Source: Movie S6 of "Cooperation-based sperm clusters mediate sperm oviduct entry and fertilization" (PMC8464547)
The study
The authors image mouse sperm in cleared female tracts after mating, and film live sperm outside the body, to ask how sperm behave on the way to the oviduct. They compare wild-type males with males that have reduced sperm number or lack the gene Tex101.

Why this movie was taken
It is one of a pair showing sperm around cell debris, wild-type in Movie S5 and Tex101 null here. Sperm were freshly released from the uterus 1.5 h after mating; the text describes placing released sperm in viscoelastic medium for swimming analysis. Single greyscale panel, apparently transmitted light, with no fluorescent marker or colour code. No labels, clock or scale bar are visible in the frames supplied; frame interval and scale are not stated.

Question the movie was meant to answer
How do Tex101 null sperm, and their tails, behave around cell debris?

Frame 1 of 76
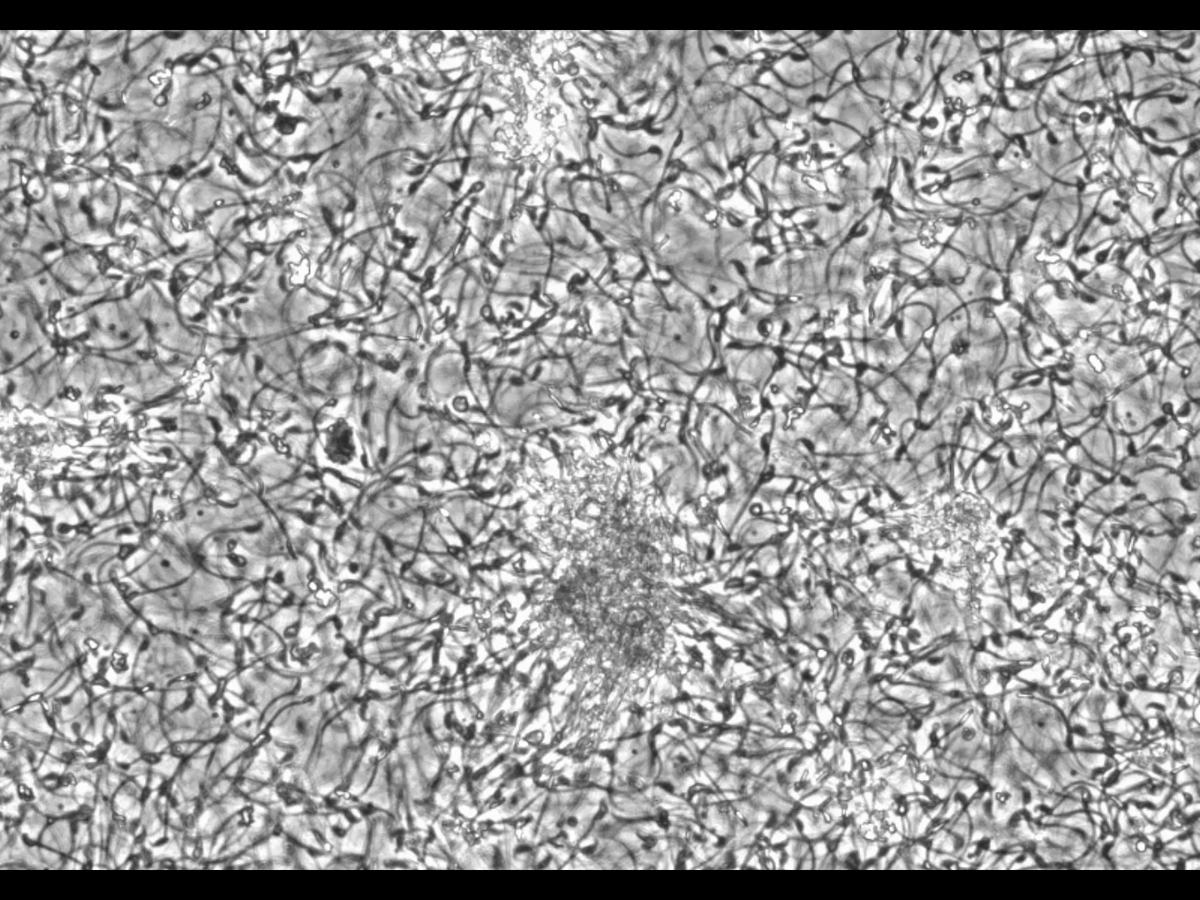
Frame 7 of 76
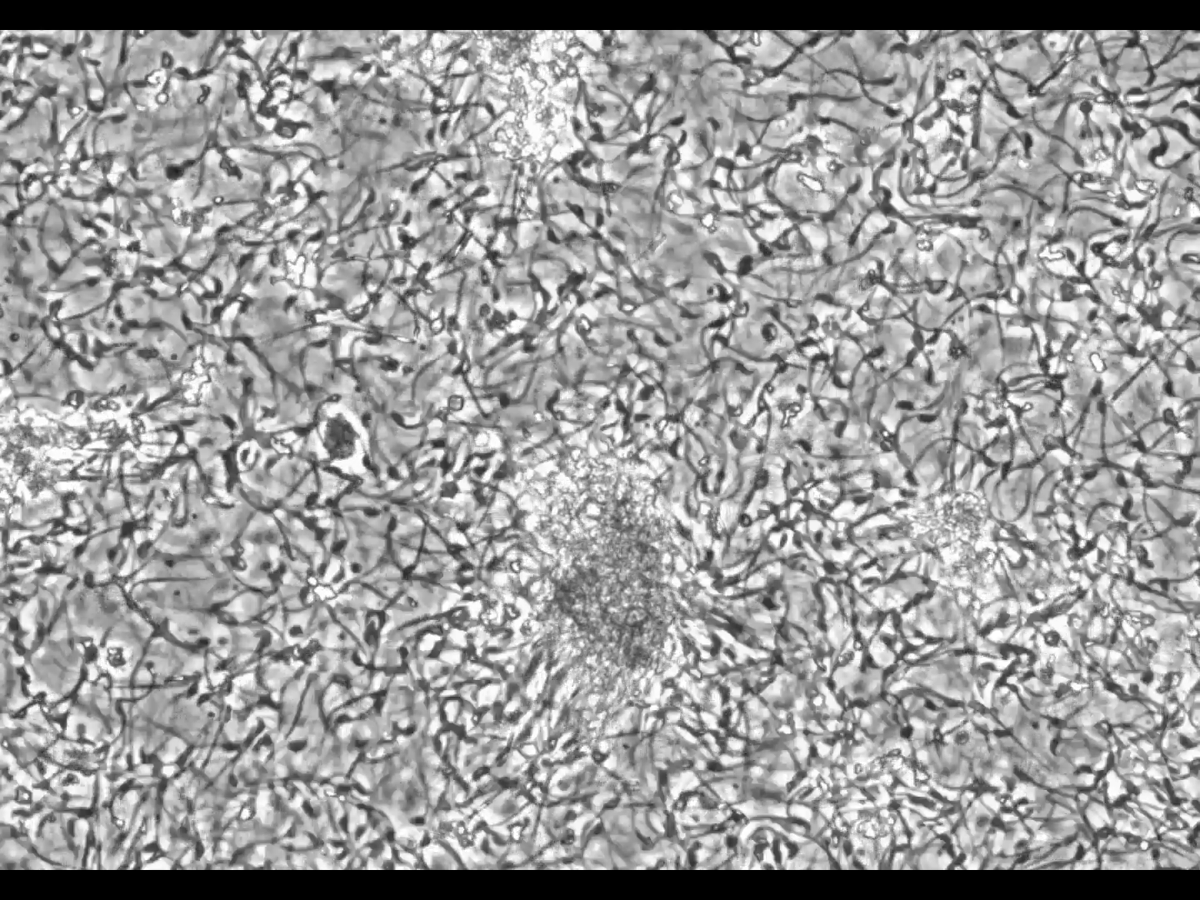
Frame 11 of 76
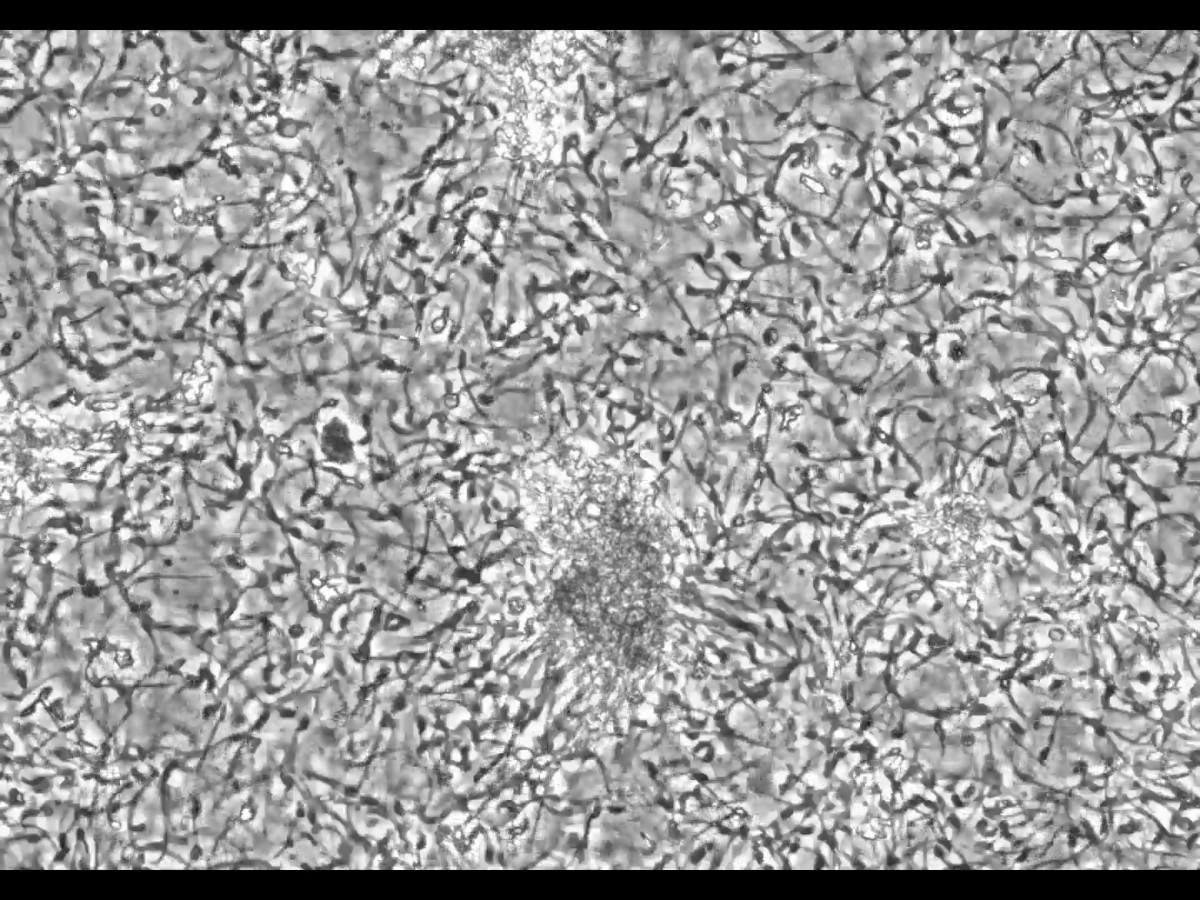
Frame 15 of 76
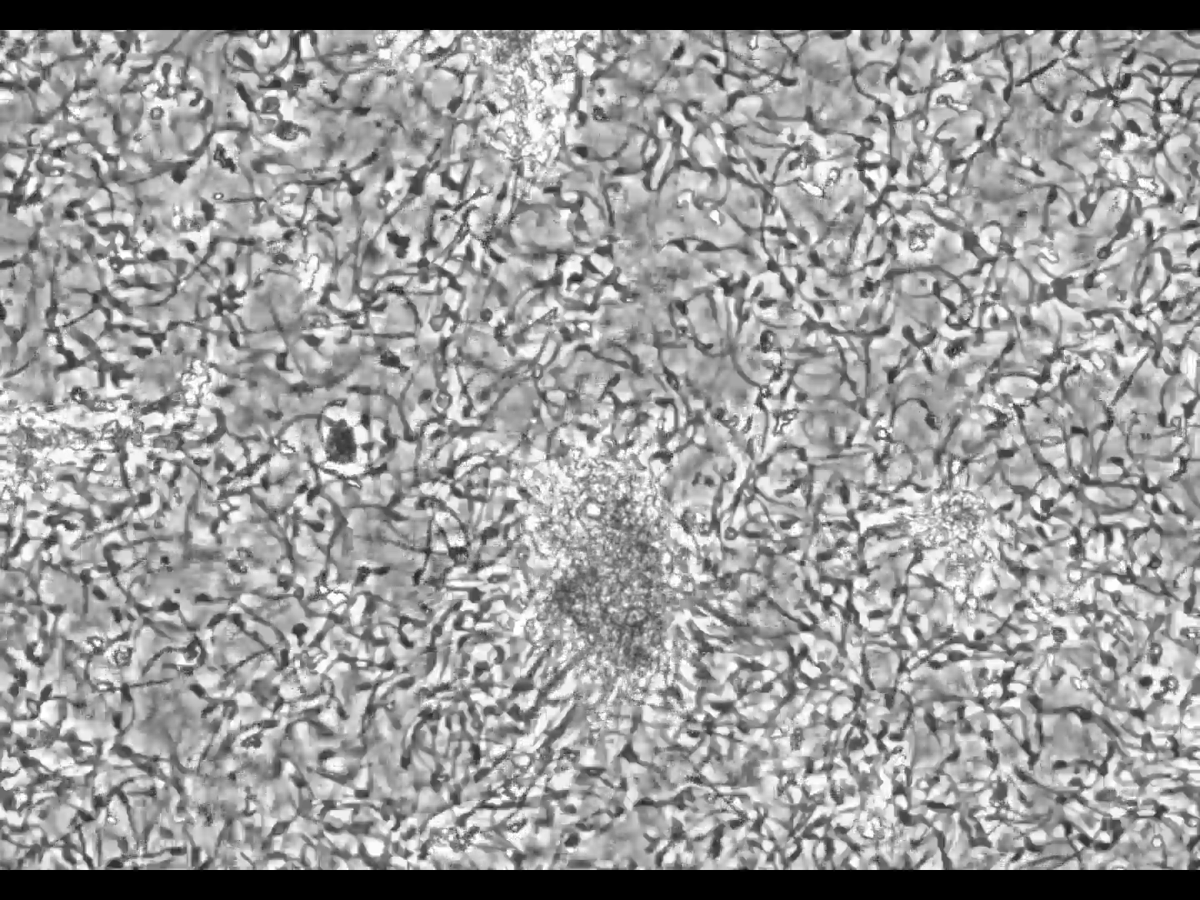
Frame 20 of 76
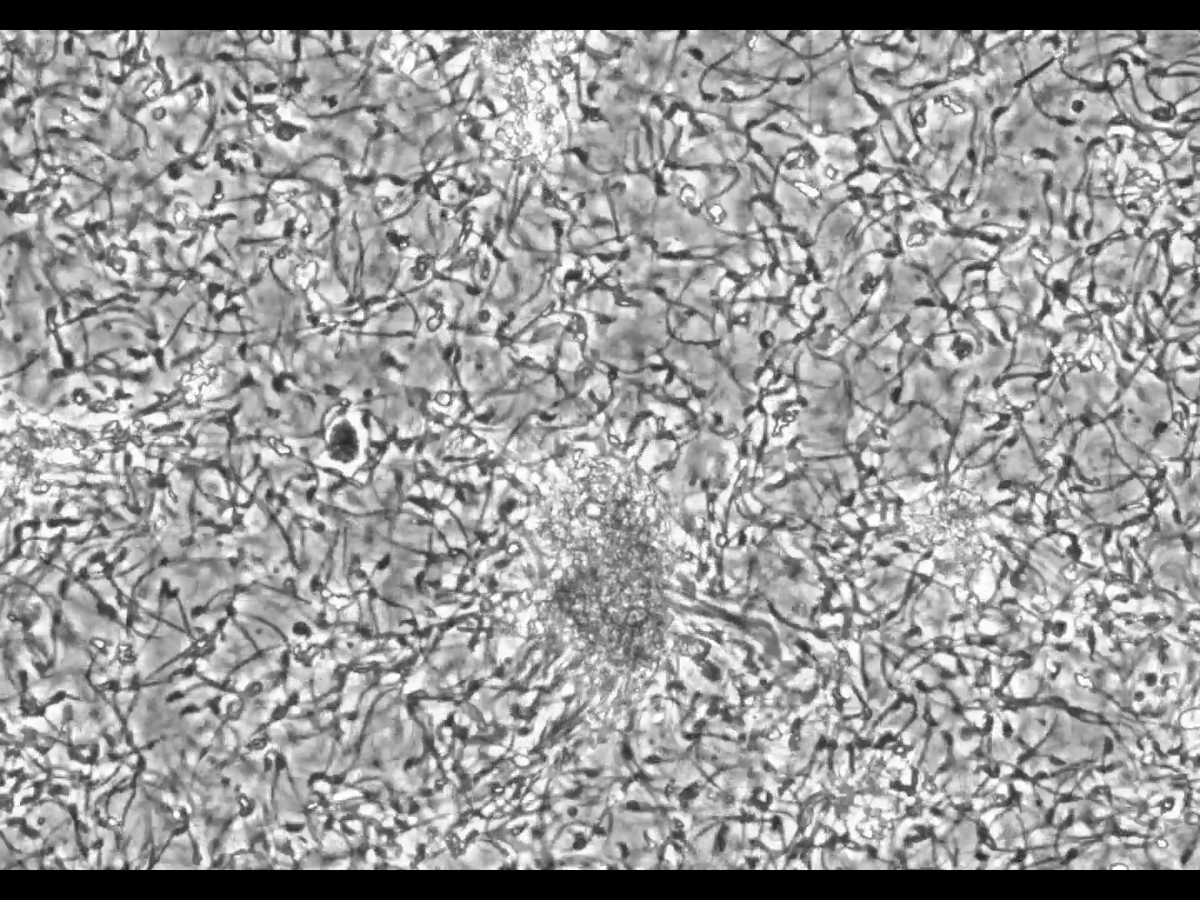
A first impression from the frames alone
Null sperm keep an outward-aligned fan at debris without a shared beat rhythm. Seen: tails on the lower flanks tend outward throughout, and neighbours repeatedly share a direction or curve, but the pattern is redrawn irregularly. The earlier analysis found no repeating cycle here, whereas bundles in the presumed wild-type companion movie returned to the same bend about every 14 to 19 frames. Inference: retention and alignment at debris may be separable from phase-locking. TEX101 loss could change surface contacts between sperm, but clump size, sperm number, fluid or sampling could equally explain the difference, with one clump per movie and inferred genotypes.

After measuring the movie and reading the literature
Mutant sperm aligned, with no strong shared beat
Around one clump of debris, sperm presumed to lack Tex101 point outward in two lasting patches without the strong collective swinging seen at the one normal-sperm clump, but that normal clump also has outward-pointing patches that do not clearly swing.

In the presumed wild-type movie, some sperm tails around debris form thick bundles that swing like whips. The claim is that presumed Tex101 null sperm keep outward alignment at debris but lose the common rhythm. There is one clump per genotype, so nothing here can be assigned to the gene.

Two measurements narrow the claim. First, alignment without clear rhythm also occurs in wild type: of 11 lastingly aligned sector-rings, only 2 pass the rhythm threshold, compared with 1 of 6, marginally, in the null. Second, the rhythm test sees only strong bundles. Mixing the wild-type signal with null texture at 0.7 weight already hides most of it. Weak or single-tail rhythm in the null is therefore untested, and single tails could not be followed by eye.

What remains is solid for this clip. On the lower right and lower left flanks, tails point outward more than in any comparable background sector (0.27 and 0.33; background maximum 0.13). The order lasts through the movie and persists after still structure is removed, so moving tails contribute. Strong rhythm is absent: 1 of 45 null sector-rings passes, against 14 of 45 in wild type and 10 of 45 once wild type is resampled to the null timing. That control matters, because the null file repeats nearly a third of its transitions, skips other steps and changes about 2.5 times faster per step. Wild type is not one oscillator either: its bundles run at about 14-15 and about 20 frames.

The fan is not clearly repeated at three smaller masses in the null movie; an earlier higher count was an edge error. 'Retention' is unproven, since texture persistence is at most modestly above background.

The best reading is modest: this null clump has a loose, partly aligned fringe and no cohesive bundle. Poor null aggregation, visible in Fig. S2, and an altered beat would fit, but so would fewer attached sperm.

The paper already states the main contrast, synchronized wild-type tails against null sperm forming neither clusters nor unified force, and labels the null still disordered although outward streaks are visible. Alignment without synchrony is known from bovine sperm clusters, and synchrony only on some occasions from live mouse uterus. What is left as new is a small correction: one null clump is partly ordered. Size-matched clumps from several males at known frame rate are needed.

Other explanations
1. Ordinary fringe present in both genotypes: WT too has aligned sectors below the rhythm threshold (9 of 11). This is a strong rival to any claim that alignment without rhythm is a null trait; about 45%.
2. Fewer or more loosely packed attached sperm irrespective of genotype: WT bundles are thick, the null fringe thin; not separable from genotype; about 35%.
3. Weak rhythm missed: blending shows rhythm diluted to 0.5-0.7 weight is mostly lost; about 30% for weak rhythm. For a strong rhythm hidden by skipped frames or compression about 7%, since WT survives those degradations, though a much faster null beat is not excluded.
4. Fixed fibres or dead tails: some static contrast at lower left (24.9 against 12.9 +/- 3.4), but order survives mean subtraction and differencing; about 10% as main cause.
5. Passing sperm guided by the debris edge: fan correlation at 5 steps 0.08-0.24 against 0.09 background; about 30%.
6. Clump size: low-motion areas 25,756 against 28,089 px argue against a large effect, scale unstated; about 5%.

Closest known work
Nearest opened: PMC6197292 (passages) states that bovine sperm flagella are 'not necessarily synchronised within a cluster' and that synchronisation is not observed to be necessary for clustering. Same principle; free-swimming bovine sperm, no mutant, no debris.
PMC11584178 (opened, passages): live mouse uterus, unidirectional clustering gives synchronized beating 'on some occasions'; no knockout or debris in the passages read.
PMC8464547 (opened, source): synchronized WT, disordered null sperm at debris; alignment and rhythm not separated or measured.
PMC5466690, PMC4113993, PMC4804279: abstracts only; aligned bovine clusters in viscoelastic fluid, distance-dependent synchrony of Volvox flagella, and Tex101/Ly6k null oviduct entry failure.
Left as new: only that one presumed null clump has two persistent outward-aligned flanks despite the 'disordered' label.

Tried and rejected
Frame-index period comparison: rejected, unequal sampling. Strong rhythm lost to timing or compression: not supported. Total absence of rhythm: withdrawn, because blending shows limited sensitivity. Alignment without rhythm as a null-only trait: rejected, WT shows it too. Repeat of the fan at the top null mass: withdrawn, empty off-frame sectors. Fixed fibres as sole cause: rejected. Single-tail tracking: failed, compression smears tails. Neighbour coherence of orientation fluctuations: null 0.03 against background 0.01; WT 0.23 in one ring but 0.06 farther out, only supporting. Radial order of the WT innermost ring was weak overall (0.02), rising to 0.10-0.13 farther out, so ring choice matters. The first rhythm map and the paper text arrived in the same batch, so later tests were not blind.

